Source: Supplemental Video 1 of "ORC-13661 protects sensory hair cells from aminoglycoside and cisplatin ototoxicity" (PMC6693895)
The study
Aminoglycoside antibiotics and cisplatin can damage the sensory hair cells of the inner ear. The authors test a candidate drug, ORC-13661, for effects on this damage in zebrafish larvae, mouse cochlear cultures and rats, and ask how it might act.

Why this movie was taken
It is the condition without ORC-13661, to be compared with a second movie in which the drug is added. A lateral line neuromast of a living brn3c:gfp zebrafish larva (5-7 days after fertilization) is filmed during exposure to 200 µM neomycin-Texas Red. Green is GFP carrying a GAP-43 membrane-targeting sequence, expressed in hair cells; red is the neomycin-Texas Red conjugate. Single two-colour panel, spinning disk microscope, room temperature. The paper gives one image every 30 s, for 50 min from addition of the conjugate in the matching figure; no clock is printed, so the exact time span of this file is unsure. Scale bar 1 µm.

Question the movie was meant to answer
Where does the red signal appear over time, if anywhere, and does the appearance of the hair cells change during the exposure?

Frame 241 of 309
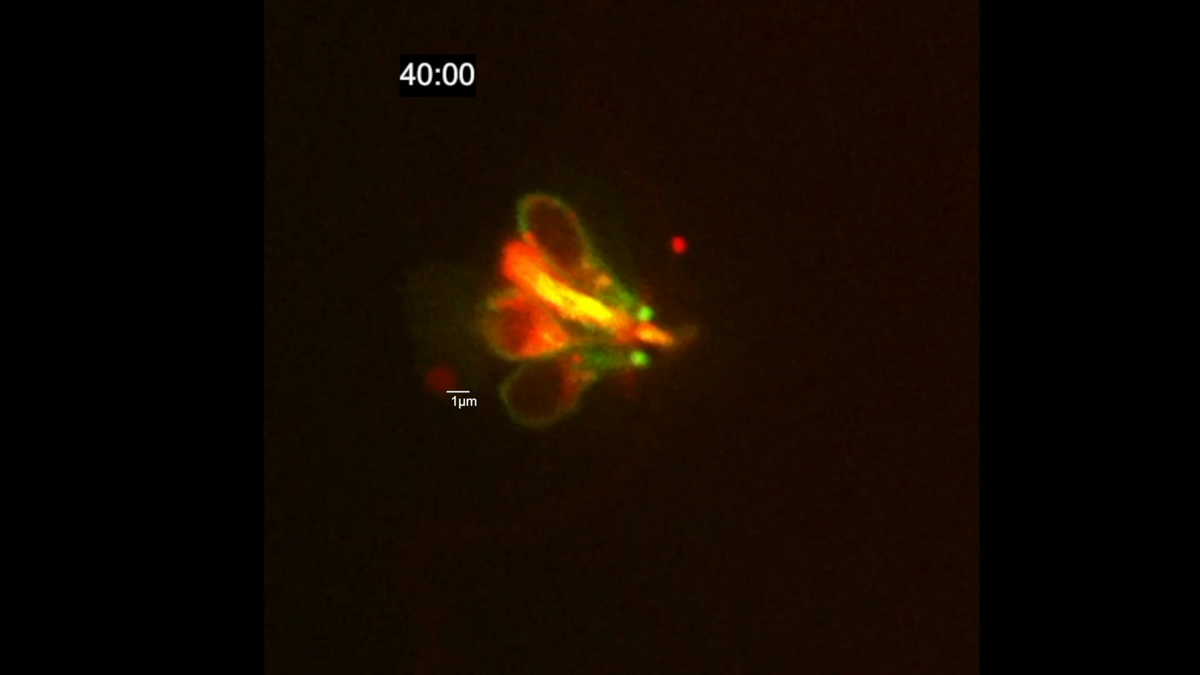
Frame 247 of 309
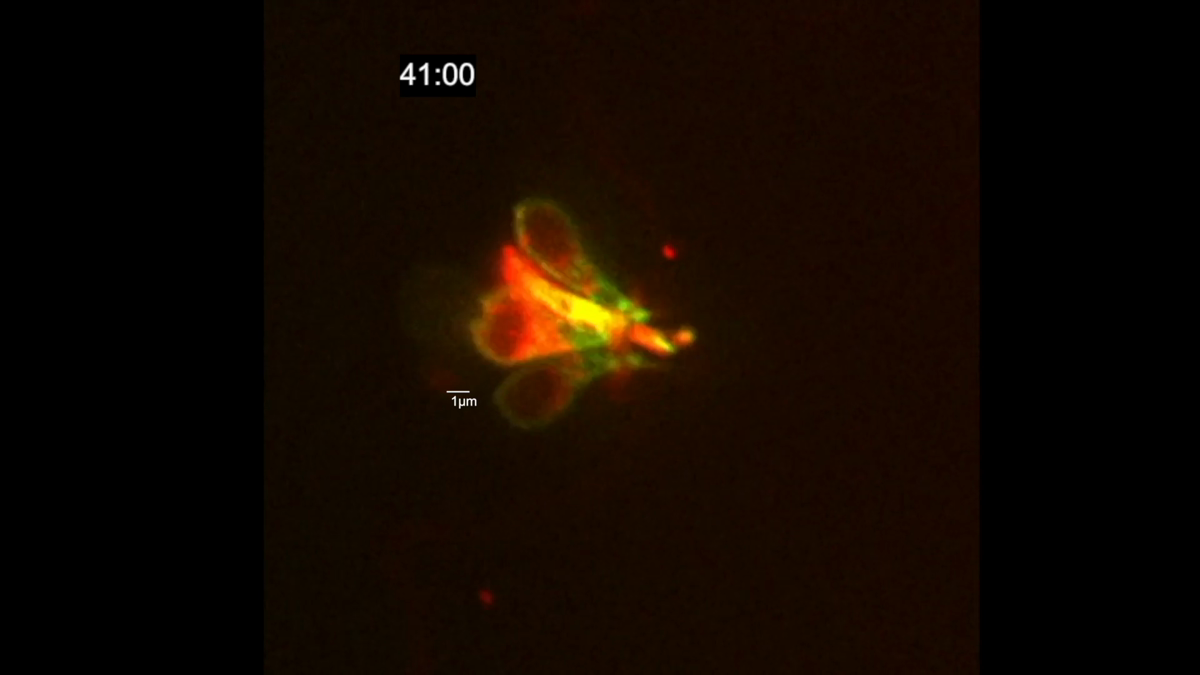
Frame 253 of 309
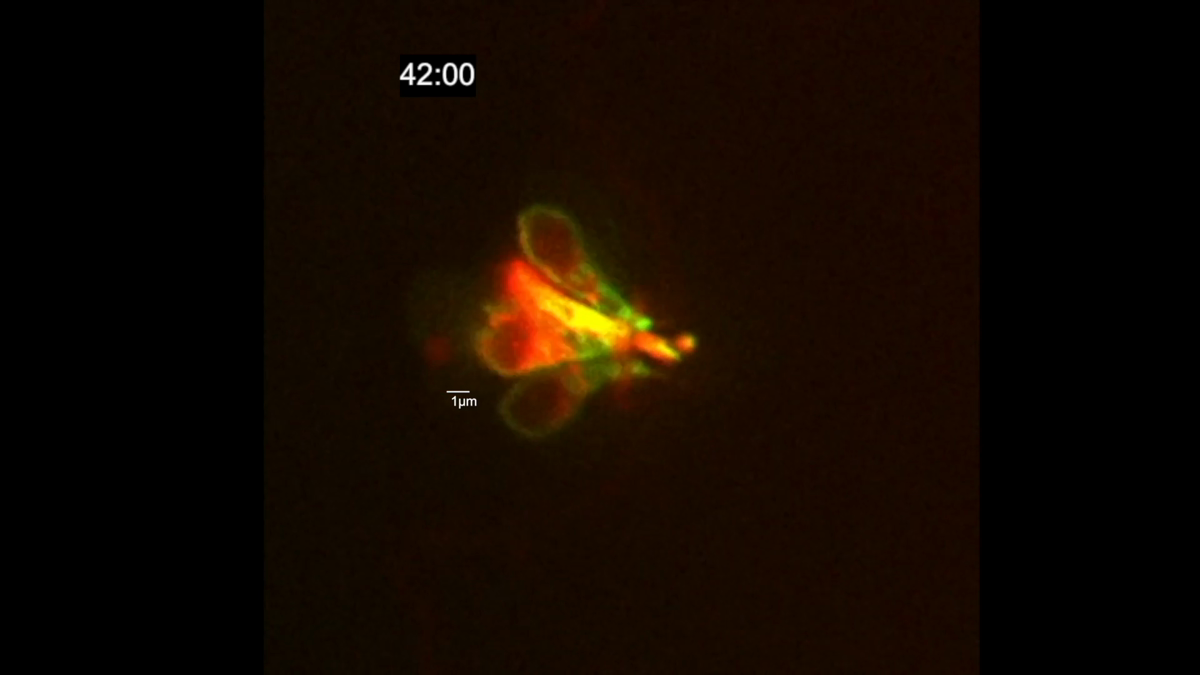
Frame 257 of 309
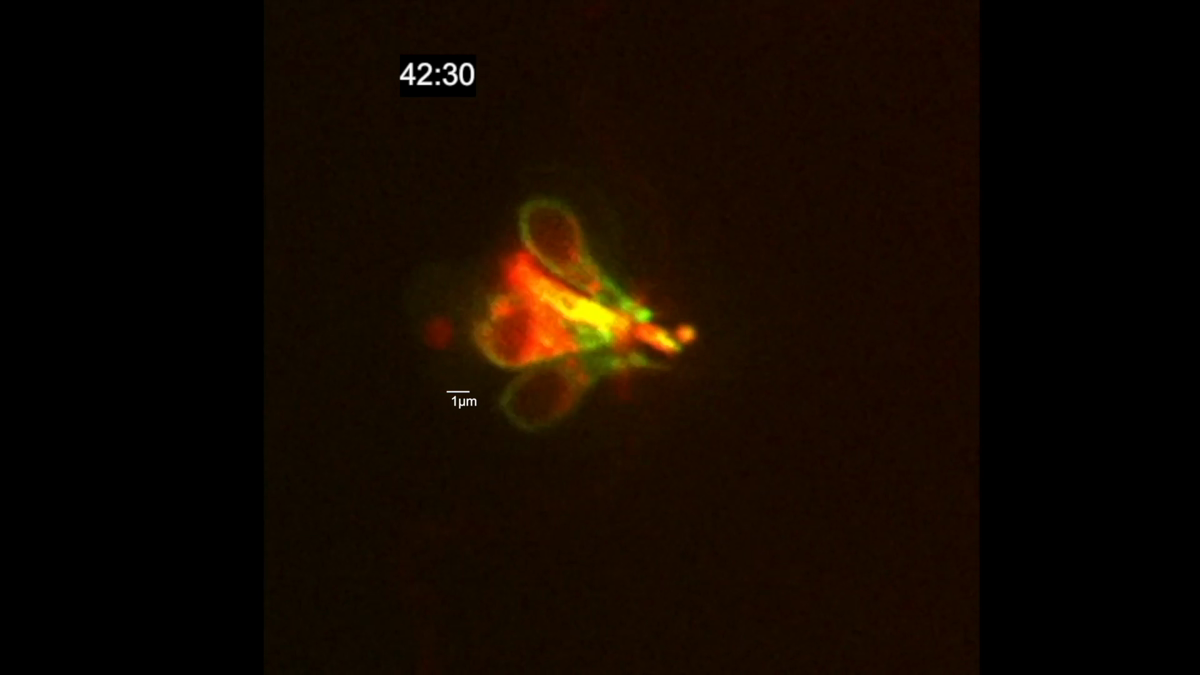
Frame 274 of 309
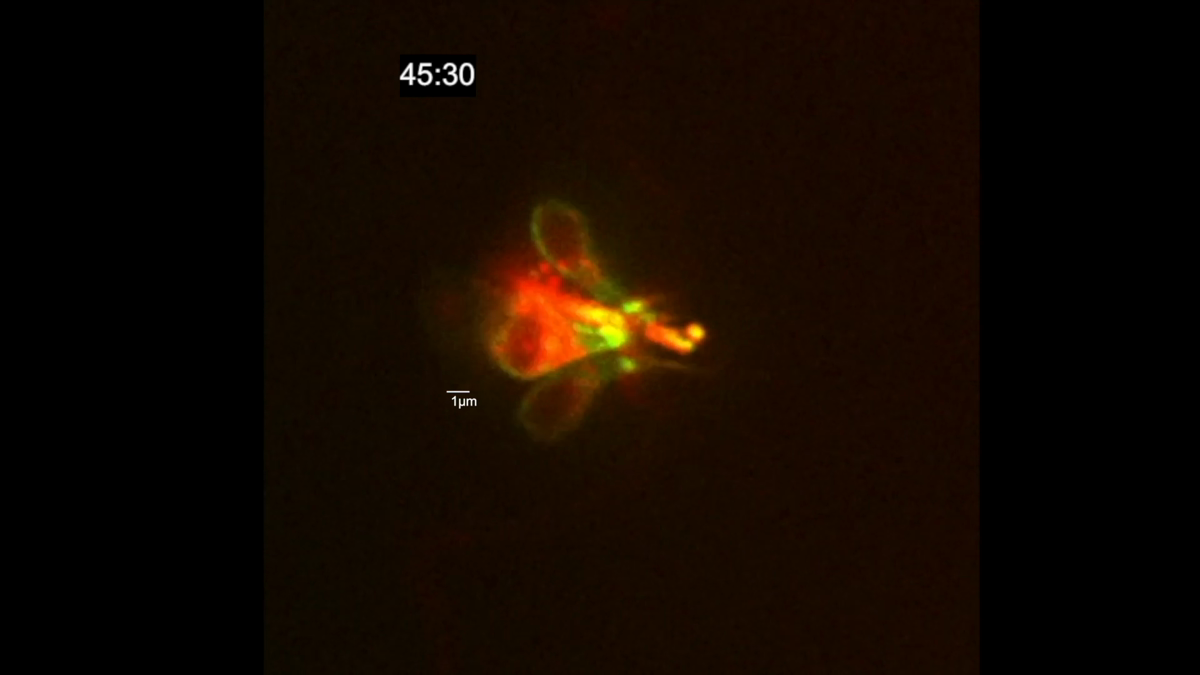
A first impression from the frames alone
A round, neomycin-rich, GFP-negative body stays put for about 14 min, then moves several micrometres toward the collapsing cell just before its base breaks up. Frames: the body sits near the lower basal edge of the neighbour from about 27:00 to 41:00. Between about 41:00 and 44:00 it shifts along the basal side of the neuromast toward the asterisked cell. By eye this is 3-4 scale-bar lengths, far more than the hair cells move. By 45:00-45:30 the asterisked base is ragged and surrounded by diffuse drug, and the body then stays near that region. My notes recorded the body but not this movement. Established: macrophages enter neuromasts soon after neomycin and take up hair cell debris. Inference: the body could be cargo inside a phagocyte that responds to the dying cell. A tilted structure crossing the plane, or two different bodies appearing in turn, could mimic the movement.

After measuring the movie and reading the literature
Drug-filled body moves behind dying hair cells
In one fish sense organ dying from a fluorescent antibiotic, a round drug-filled body behind the hair cells moves about 3.6 scale-bar lengths in two minutes, next to or inside a faint shape-changing cell that may be a scavenger.

What cannot be tested comes first. No marker identifies a phagocyte here, only one plane was filmed, and this is one body making one shift in one untreated neuromast. Whether it responds to a dying cell is untested.

The movement itself is real. The red body appears at about 27:00 and stays around one site until 41:30, wobbling by about 9 px between images and changing brightness as if shifting in depth. In the next two minutes it travels 78 px, 3.6 scale-bar lengths, along the basal side toward the dying cells, while the hair cells shift about 3 px net. The old site empties, a middle site fills, then the new one, which favours one object over two. One plane cannot exclude an oblique path.

The first reader missed a faint green haze behind the hair cells. It grows after the asterisked cell loads with drug, and its outline forms changing lobes, as a crawling cell's would. Early on the red body sits in a dark hole in this haze: 18 of 20 acquisitions, against 1 of 61 at control sites. Bright free red particles make no such hole in 6 of 6 measurements, so it is not a colour-encoding fault. This fits a vacuole inside a cell.

The evidence weakens when it matters most. During the shift the hole is present in 1 of 4 acquisitions and afterwards in 4 of 9, never by a clear margin. The lower part of the haze did not withdraw in step with the body. So being carried is inferred. In the drug-protected movie I saw neither body nor lobed cell, though its basal glow varies.

A phagocyte, probably a macrophage, remains the best explanation at about 0.62. A supporting cell, or a loose drug-filled fragment beside out-of-focus debris, are live rivals.

The timing claim is weak. The asterisked cell had collapsed by 22:30, and a box at its base faded before the shift, partly through drift. The red cloud becomes conspicuous afterwards. One sequence gives no cause.

Figure 11 shows the body, unlabelled, at 30 and 40 min, but not the shift; Figure 12 and all four supplement pages do not address it. Macrophage entry and debris uptake after neomycin are published in PMC7820375. What is left as new is one live track of a drug-rich body beside a motile-looking cell. Live imaging from 2017 that I could not open may already show more. A macrophage reporter with z-stacks and drug washout would settle it.

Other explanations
Supporting cell with phagosome or drug-loaded lysosome (0.15). For: supporting cells are called amateur phagocytes. Against: the haze is absent early, spreads, and changes lobes. Untested: no supporting-cell label.
Out-of-focus debris or leaked GFP plus a loose drug-filled fragment that is pushed or drifts (0.15). For: haze present in both channels; no significant hole during the shift, 0 of 4 by 1.5 levels; focus changes. Against: lobed changing outline, 18 of 20 early holes.
Two bodies in turn or a tilted structure (0.05). Against: sequential middle positions, old site empty from 254, no matching hair-cell shift. For: the body is dim at 248-251 and 263, so a change of depth is likely, and one plane cannot exclude an oblique path.
Halo or compression artefact (0.03). Against: free red particles of R 165-229 show no green dip in 6 of 6 measurements.
Macrophage and neutrophil are not separable and are pooled in the 0.62.

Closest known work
Nearest opened: PMC7820375 (passages). Same: zebrafish lateral line, neomycin; macrophages next to neuromasts enter within 10-20 min, contact hair cells and internalise otoferlin-labelled debris. Differs: the passages read describe fixed mpeg1:yfp fish and no fluorescent drug in a phagocyte. Left as new: one drug-rich body tracked live beside a faint motile cell, with a 78 px shift.
PMC8555980 (opened, passages): macrophages internalise debris after mechanical injury; cites Hirose 2017 for live time-lapse after neomycin.
PMC5544544 (Hirose 2017, cited) and PMC4816108 (supporting-cell phagocytosis, live): tried, not available; either may hold a closer match.
PMC11602426 (opened, passages): neo-TR within hair cells; no phagocyte passage returned.
PMC8133782 (opened, passages): MET blockers; no phagocyte passage returned.

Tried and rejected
First tracker lost the body at 254 and locked onto the scale bar; replaced.
Track after frame 290 rejected: merges with diffuse red.
Faint-cell area threshold not used as a size: it counts hair-cell edge glow before frame 120.
One-sided ring comparison of the hole replaced by a two-sided test with control sites, which removed the hole claim for the shift.
Claim that the lower lobe withdrew with the body: withdrawn.
Base-box fading as a breakup clock: confounded by drift.
Absolute microns: Figure 11 and movie bars are both labelled 1 µm but differ relative to the cells.

